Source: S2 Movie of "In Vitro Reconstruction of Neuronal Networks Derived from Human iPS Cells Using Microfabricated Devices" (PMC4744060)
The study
The authors differentiate human iPS cells (201B7 line) into peripheral neurons, central neurons and cardiomyocytes, and culture them in two-well PDMS chambers joined by microtunnels to study connections between cell types.

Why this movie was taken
It is a check of the cardiomyocyte differentiation, before co-culture with neurons. Embryoid bodies (floating iPS cell aggregates) were treated with CHIR99021 and then IWR-1 to induce cardiomyocytes, and filmed on day 16. No stimulation is described for this recording. Cells were loaded with Fluo-4/AM, a calcium indicator dye (green, brighter when intracellular calcium rises), and imaged in Ringer's solution on an inverted fluorescence microscope with an EM-CCD camera. Single panel; the imaged region is 1 mm × 1 mm, with black bars at the sides. The methods give 14 frames/s for cardiomyocytes and the caption says real time; some frames in the file are repeats. No clock or scale bar is visible in the supplied frames.

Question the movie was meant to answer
What do calcium signal and shape do over time in these cell aggregates, and does this differ between regions or aggregates?

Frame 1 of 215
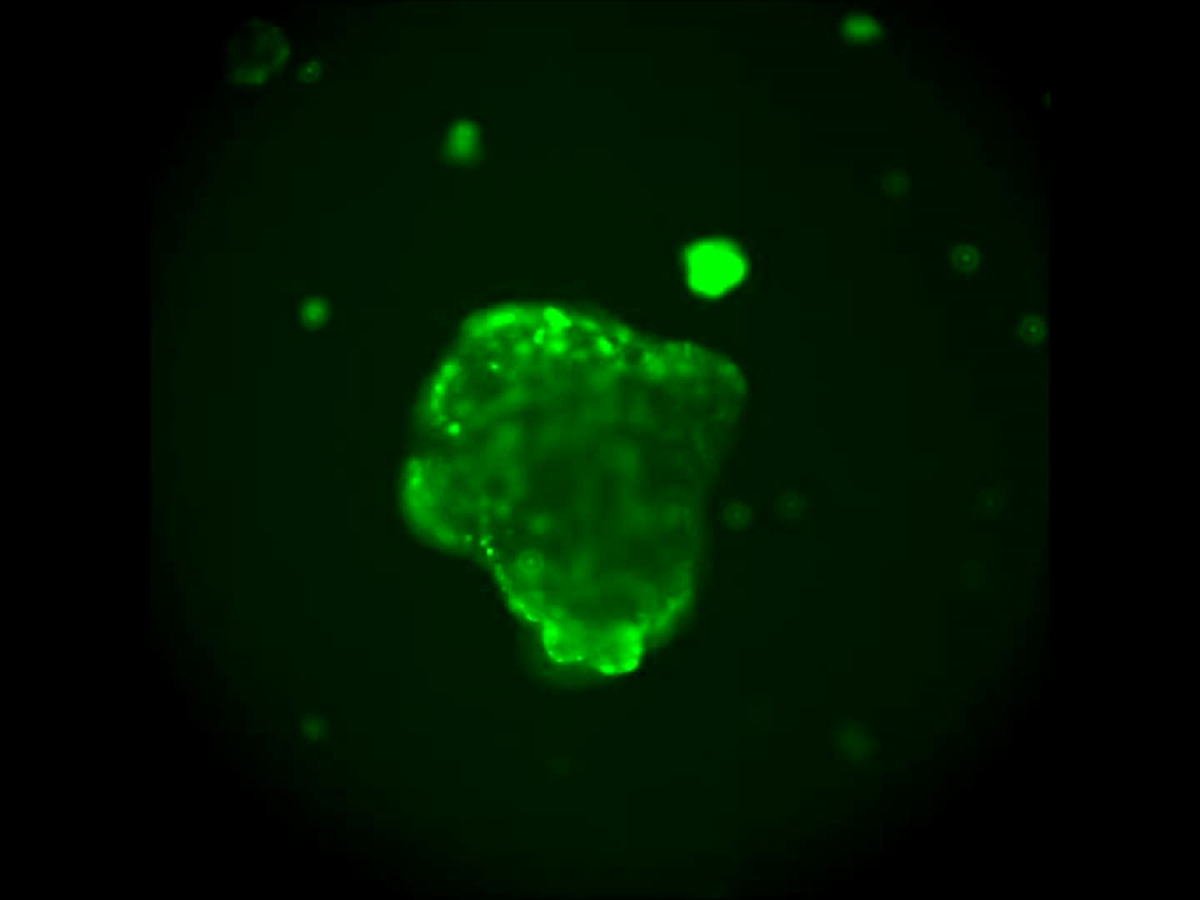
This embryoid body is a day-16 aggregate of human iPS-derived cells, pushed toward mesoderm by CHIR99021, which activates Wnt signalling, and then toward heart muscle by IWR-1, which blocks it. Such aggregates usually mix cardiomyocytes with other cell types. In cardiomyocytes generally, an action potential opens L-type calcium channels, and the entering calcium, with a variable contribution from the sarcoplasmic reticulum in immature cells, drives actomyosin shortening. SERCA and the sodium-calcium exchanger then clear it. Immature cells often pace themselves, and gap junctions spread each beat. With no stimulus described, the recording asks whether Fluo-4 transients arise spontaneously, whether the tissue shortens with them, and whether all parts take part.

The main aggregate, roughly 0.4 mm across, is lobed, with a dim interior and brighter cells along its rim and at its lower end. That pattern may reflect better dye loading at the surface, tissue thickness or cell type as much as calcium, since Fluo-4 brightness is not ratiometric. A small separate cluster nearby is saturated, perhaps from heavy loading or sustained high calcium in damaged cells; scattered cells or small clumps lie around it. One frame cannot show whether the tissue is resting or mid-beat, so this is only a reference for later changes.

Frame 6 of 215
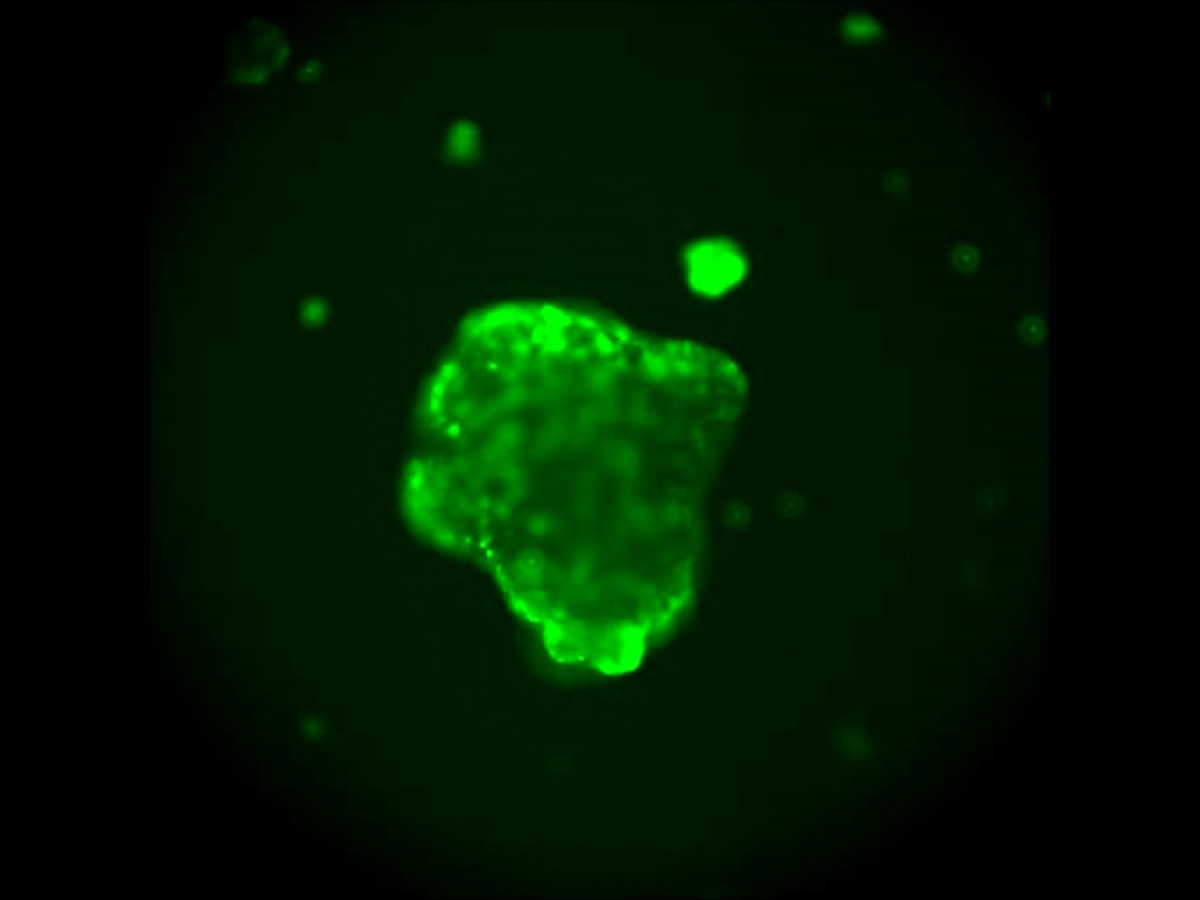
A calcium transient is rising in the main aggregate without any described stimulus, and the tissue starts to move with it. The first few frames repeat one image; once new images arrive, Fluo-4 signal climbs at every step, within about 0.2 s. The upper rim, upper-right lobe, left lobe, lower end and dim interior all brighten, with no sharp wavefront at this frame rate. The unsaturated neighbouring cells and clumps hold steady, so brighter illumination is not the cause. The separate cluster does not join in: its unsaturated margin fades slightly.

Such a fast, shared rise fits electrically coupled cardiomyocytes firing together, with calcium entering through L-type channels and perhaps released from the sarcoplasmic reticulum. Scattered light could account for some of the interior brightening, so not every region need be active. Bright surface cells at the left indentation shift by about 2 µm as calcium climbs, while loose clumps outside stay put, so the outline is nearly constant but the tissue is probably contracting slightly. Nothing before frame 1 shows a baseline, so this beat may already have been under way there.

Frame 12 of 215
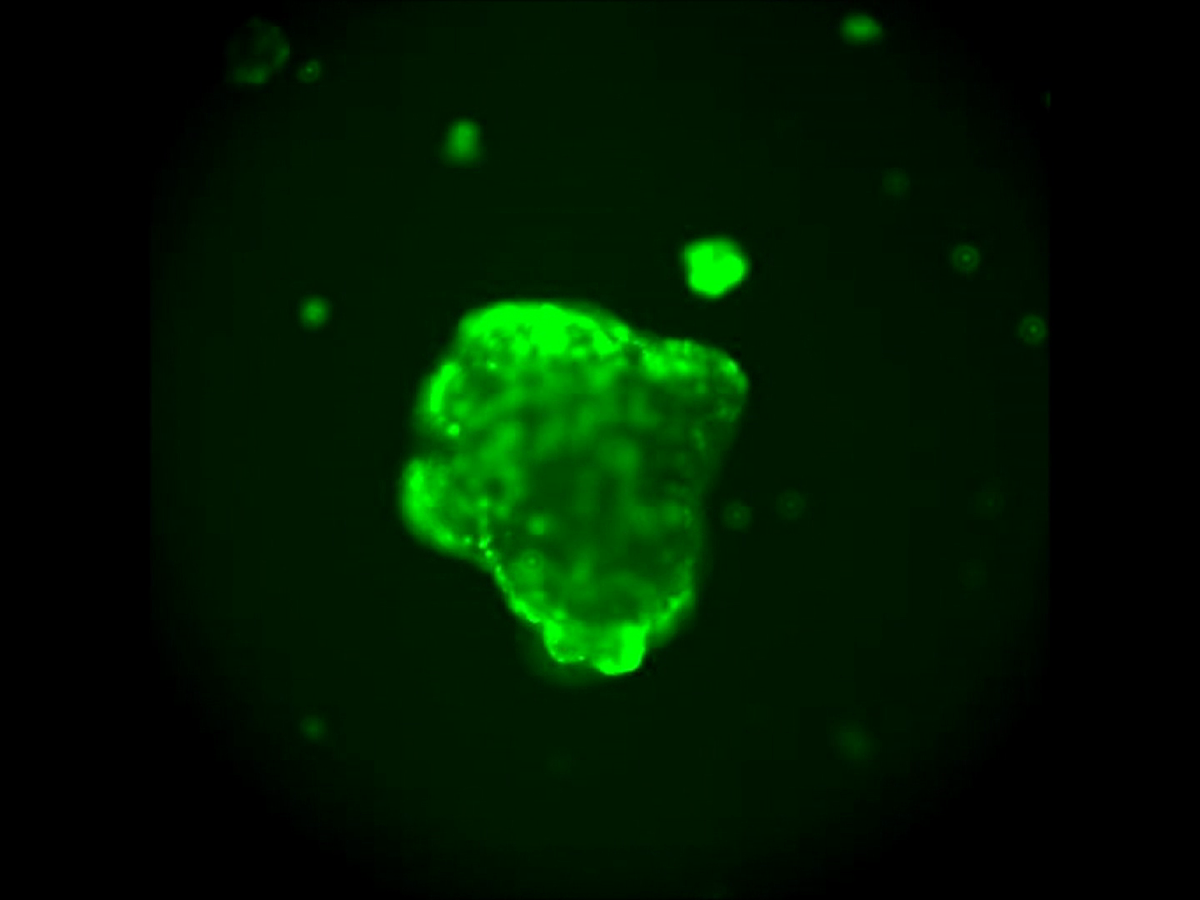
The calcium transient crests from the lower end upward: the upper tissue is still gaining while the lower tissue has begun to fall. Fluo-4 signal climbs in the upper rim until many of its cells merge into one saturated band, and it also rises in the upper interior and left lobe. The tissue between the bright margins of the lower tip, which is not saturated, peaks about two captured frames earlier and is already dimming, as is the right flank; the lower interior has levelled off. The lower cells therefore respond too, with a shorter transient, rather than responsive cardiomyocytes being confined to the upper and left tissue. Uneven dye loading still affects how large each rise looks.

In the upper cells, calcium entry and any release still outpace clearance. Immature iPS-derived cardiomyocytes often have slow upstrokes because they lack T-tubules and calcium must diffuse inward; that may apply here. The outline stays almost fixed, but the surface cells at the left indentation remain displaced by a few micrometres and creep slightly further, so the tissue is held in a small mechanical response while calcium is high. The unsaturated neighbours stay steady.

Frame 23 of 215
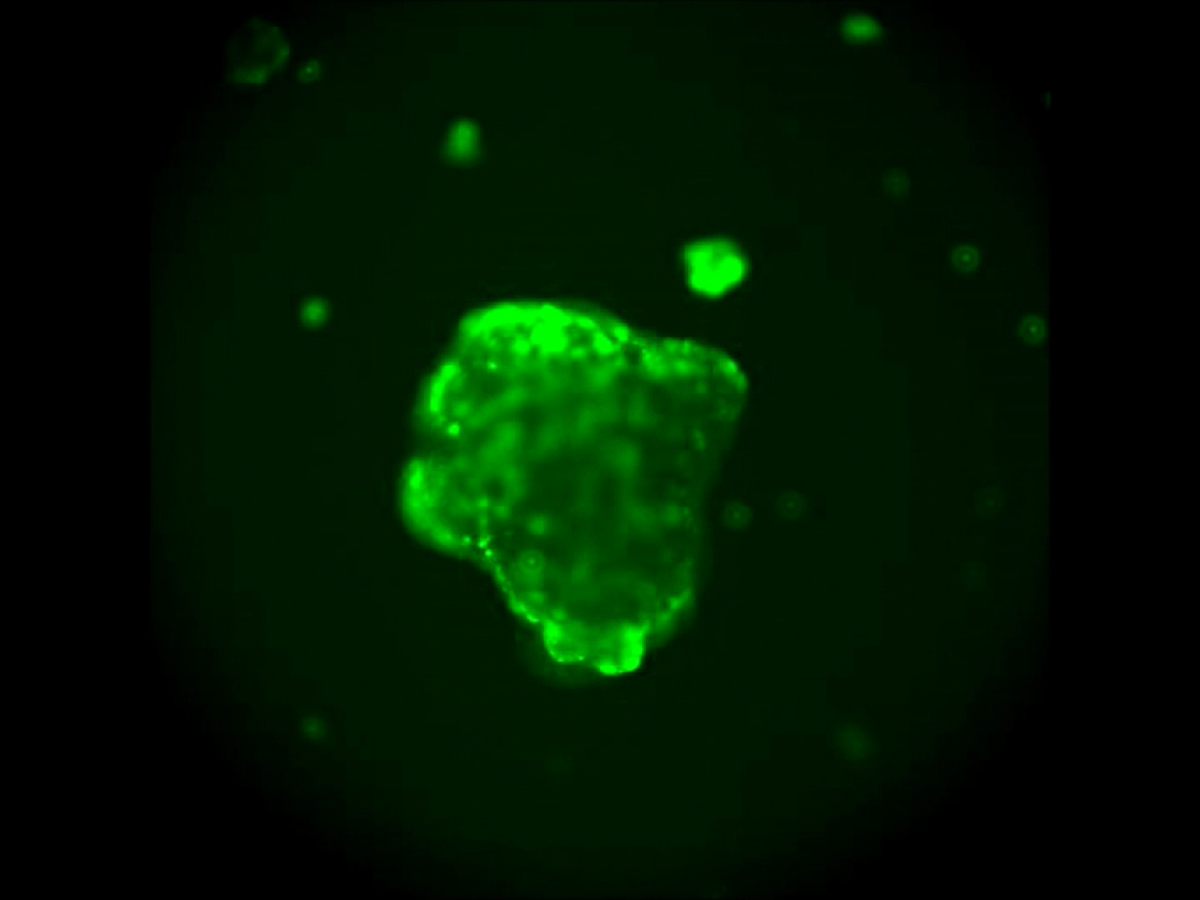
The embryoid body has passed its calcium peak and is now clearing calcium, with the lower tissue well ahead. Fluo-4 signal in the upper rim, left lobe and upper interior crests briefly, then falls gradually, so separate cells reappear in the saturated band. By the end of the interval those regions have lost about a quarter of their rise, whereas the lower tip, lower interior and right flank have lost nearly half. The decline is slower than the rise everywhere. In cardiomyocytes, SERCA and the sodium-calcium exchanger usually set this pace; calcium unbinding from the dye may slow it further.

The separate cluster dims too, revealing darker patches, while the unsaturated neighbours stay steady. This weakens the earlier idea of fixed high calcium in damaged cells: the cluster may be recovering from its own transient, since bleaching should have dimmed the neighbours as well.

The surface cells at the left indentation hold most of their displacement and only begin to drift back, so relengthening has barely started although calcium is already falling.

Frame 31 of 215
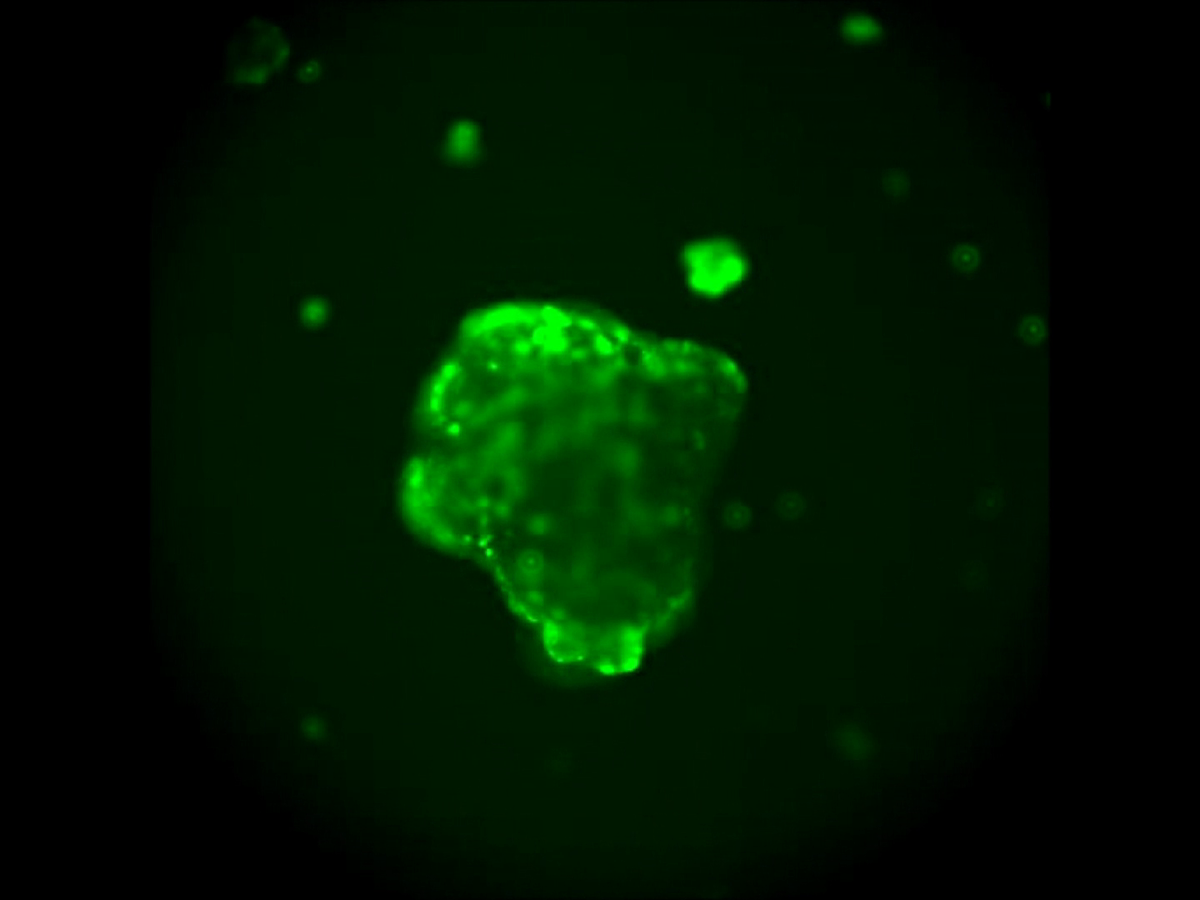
The embryoid body is still clearing calcium, and no new beat has begun. Fluo-4 signal falls gradually in every region, with individual rim cells becoming more distinct. The lower tissue stays ahead, down to about a third of its rise, while the upper rim, left lobe and upper interior are still near half. No region rebounds, which fits cells recovering from one shared transient at different speeds rather than firing independently. Pumping into the sarcoplasmic reticulum and export by sodium-calcium exchange probably continue, while pacemaker cells have yet to trigger another action potential.

The surface cells at the left indentation move back toward their starting place by nearly 1 µm as calcium falls. Movement out while calcium is high and back as it clears is what contraction and relaxation would produce, although the outline as a whole hardly changes and motion along the viewing axis would be missed. The separate cluster remains largely saturated but keeps dimming at its margins, so it is probably recovering as well, with no onset yet seen.

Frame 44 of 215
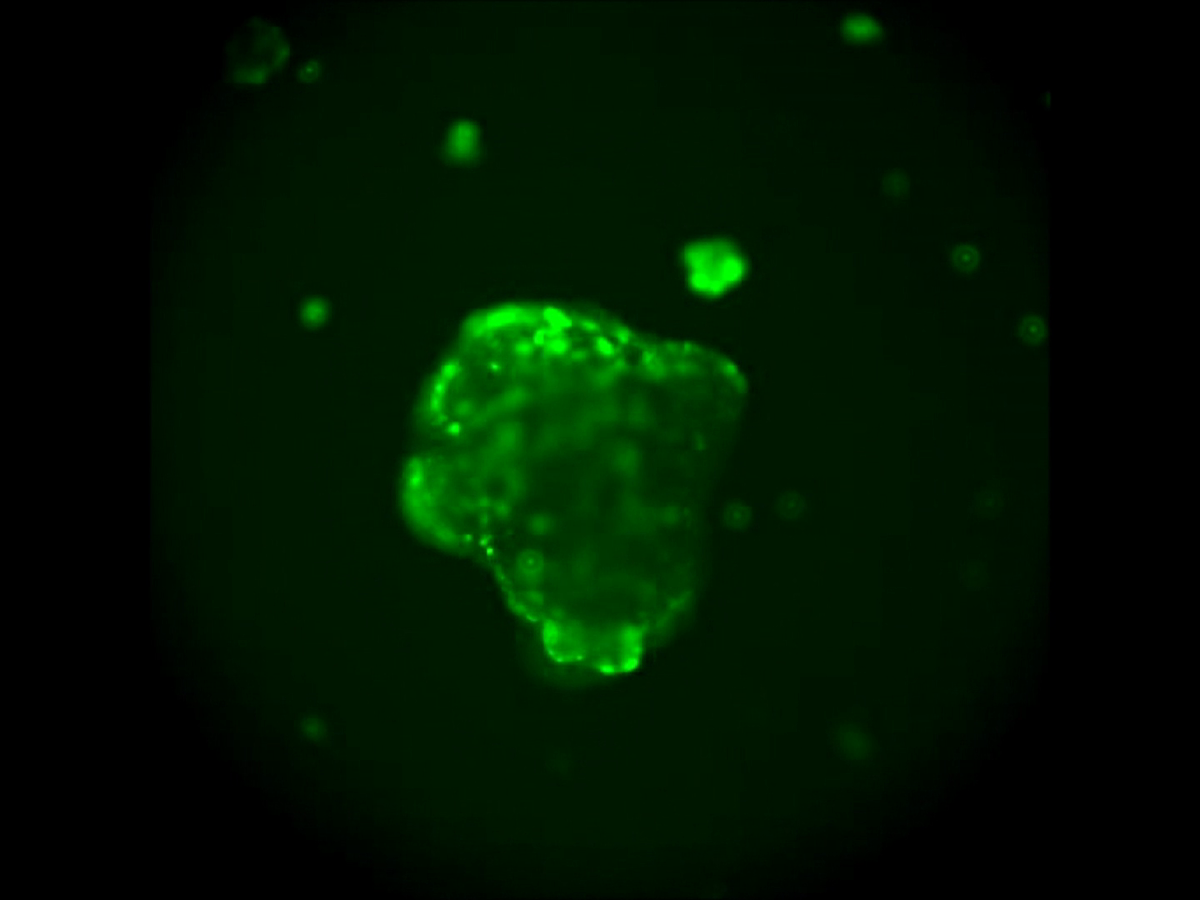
The embryoid body is moving into the slow tail of the same calcium transient while its tissue relengthens, and its cardiomyocytes have not fired again. Fluo-4 signal keeps drifting down everywhere, to about 15% of its rise in the lower tissue and nearly 30% in the upper rim and left lobe. The last merged patches of the upper rim separate further into individual cells. A slow tail is expected when SERCA and the sodium-calcium exchanger work on less and less calcium. Meanwhile, pacemaking cells are probably depolarising toward threshold, which calcium dye cannot show.

The surface cells at the left indentation move back by nearly 2 µm and come close to rest, so most of the mechanical recovery is over while calcium is still raised. In other iPS-derived cardiomyocytes, contraction also begins after the calcium rise and ends before its long tail (PMC5754453).

No region starts a beat of its own, so the tissue still behaves as one coupled unit. The separate cluster dims steadily too, its lobes becoming more distinct, while the other neighbours stay nearly steady, so recovery from its own transient is a better explanation than bleaching.

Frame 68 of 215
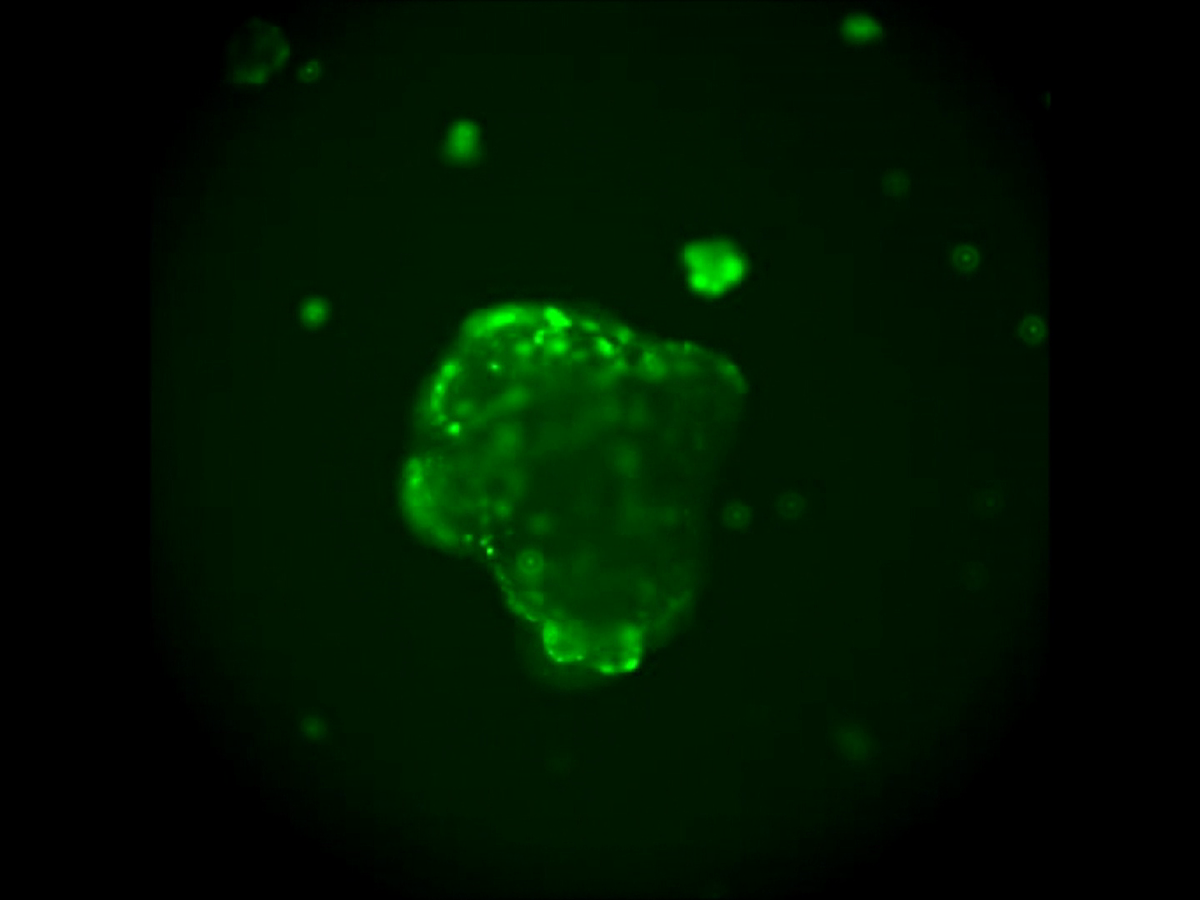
The embryoid body is returning toward diastolic calcium, and still no second beat has started. Fluo-4 signal falls smoothly across the upper interior, right side and left lobe, and the lower tip dims too, with no rebound or wavefront. The unsaturated neighbours remain nearly steady, so general bleaching is a poor explanation; continued removal by SERCA and the sodium-calcium exchanger fits better. This long tail probably reflects slow clearance in immature cells, perhaps made slower by dye buffering or a cool bath.

As the diffuse interior signal fades, bright cells along the upper rim and small spots at the left indentation persist. Much of their brightness is therefore probably resting signal from heavy dye loading, or calcium held high in unhealthy or non-muscle cells, rather than the beat itself. Those spots are now back in place and hardly move, so the tissue is mechanically relaxed while the last of the calcium is removed. The separate cluster also keeps dimming, most clearly in its fainter upper part, with no renewed rise; a falling signal alone suggests recovery but does not yet prove that it beats.

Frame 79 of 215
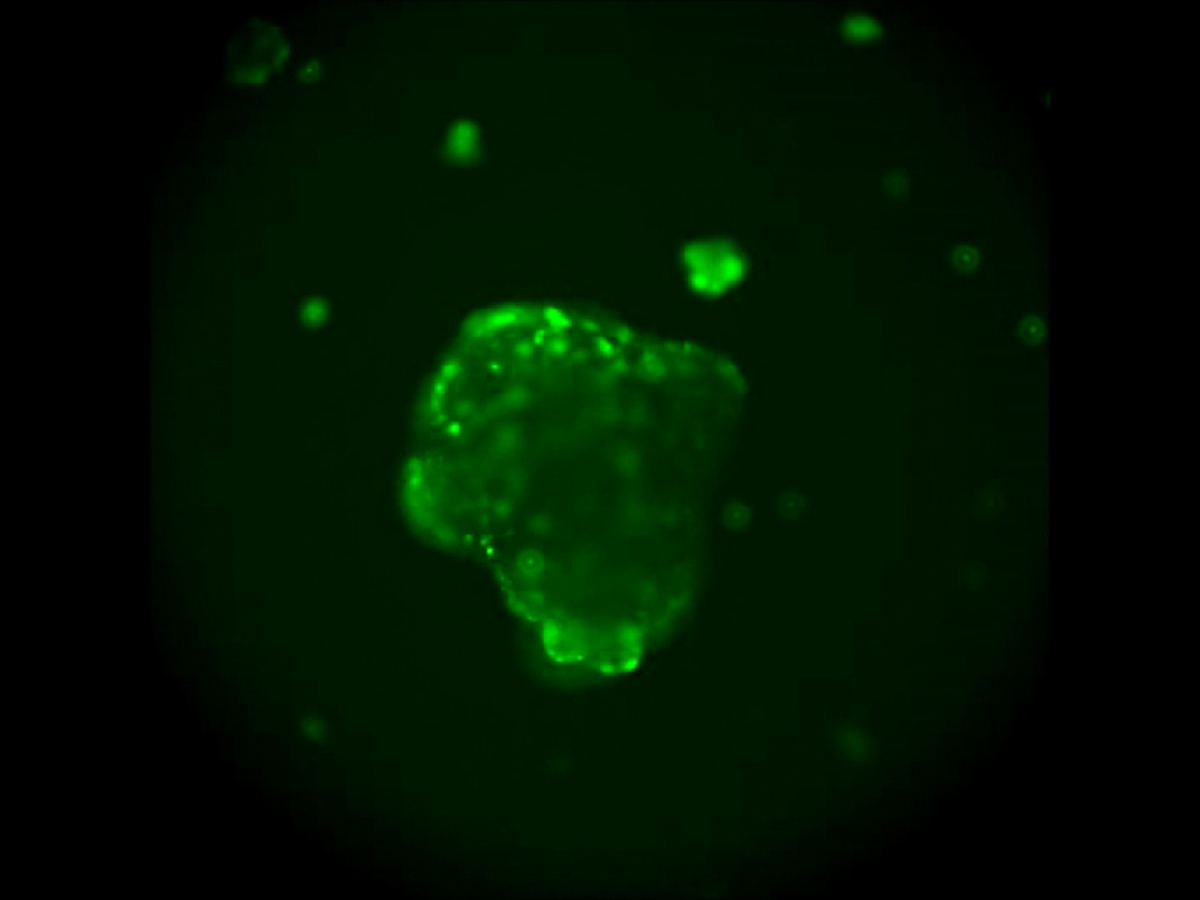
The embryoid body spends most of this interval near diastolic calcium, and its lower end may then be starting a second beat. Fluo-4 signal first settles slightly further or holds flat, as expected once SERCA and the sodium-calcium exchanger have removed most of the calcium. In the last frame, the lower tip fills in between its bright margins and the nearby lower interior and right flank brighten slightly, while the upper rim and left lobe show no matching rise. The unsaturated neighbours stay steady, so brighter illumination is unlikely.

If this rise continues, the lower tissue probably lies nearer the pacemaking cells, with gap junctions carrying excitation upward. Alternatively, the lower cells may simply raise calcium sooner after a shared action potential, or be firing on their own. One small step cannot separate these. The outline and surface spots have not moved, so no mechanical response accompanies the rise yet, and the separate cluster shows no clear rise.

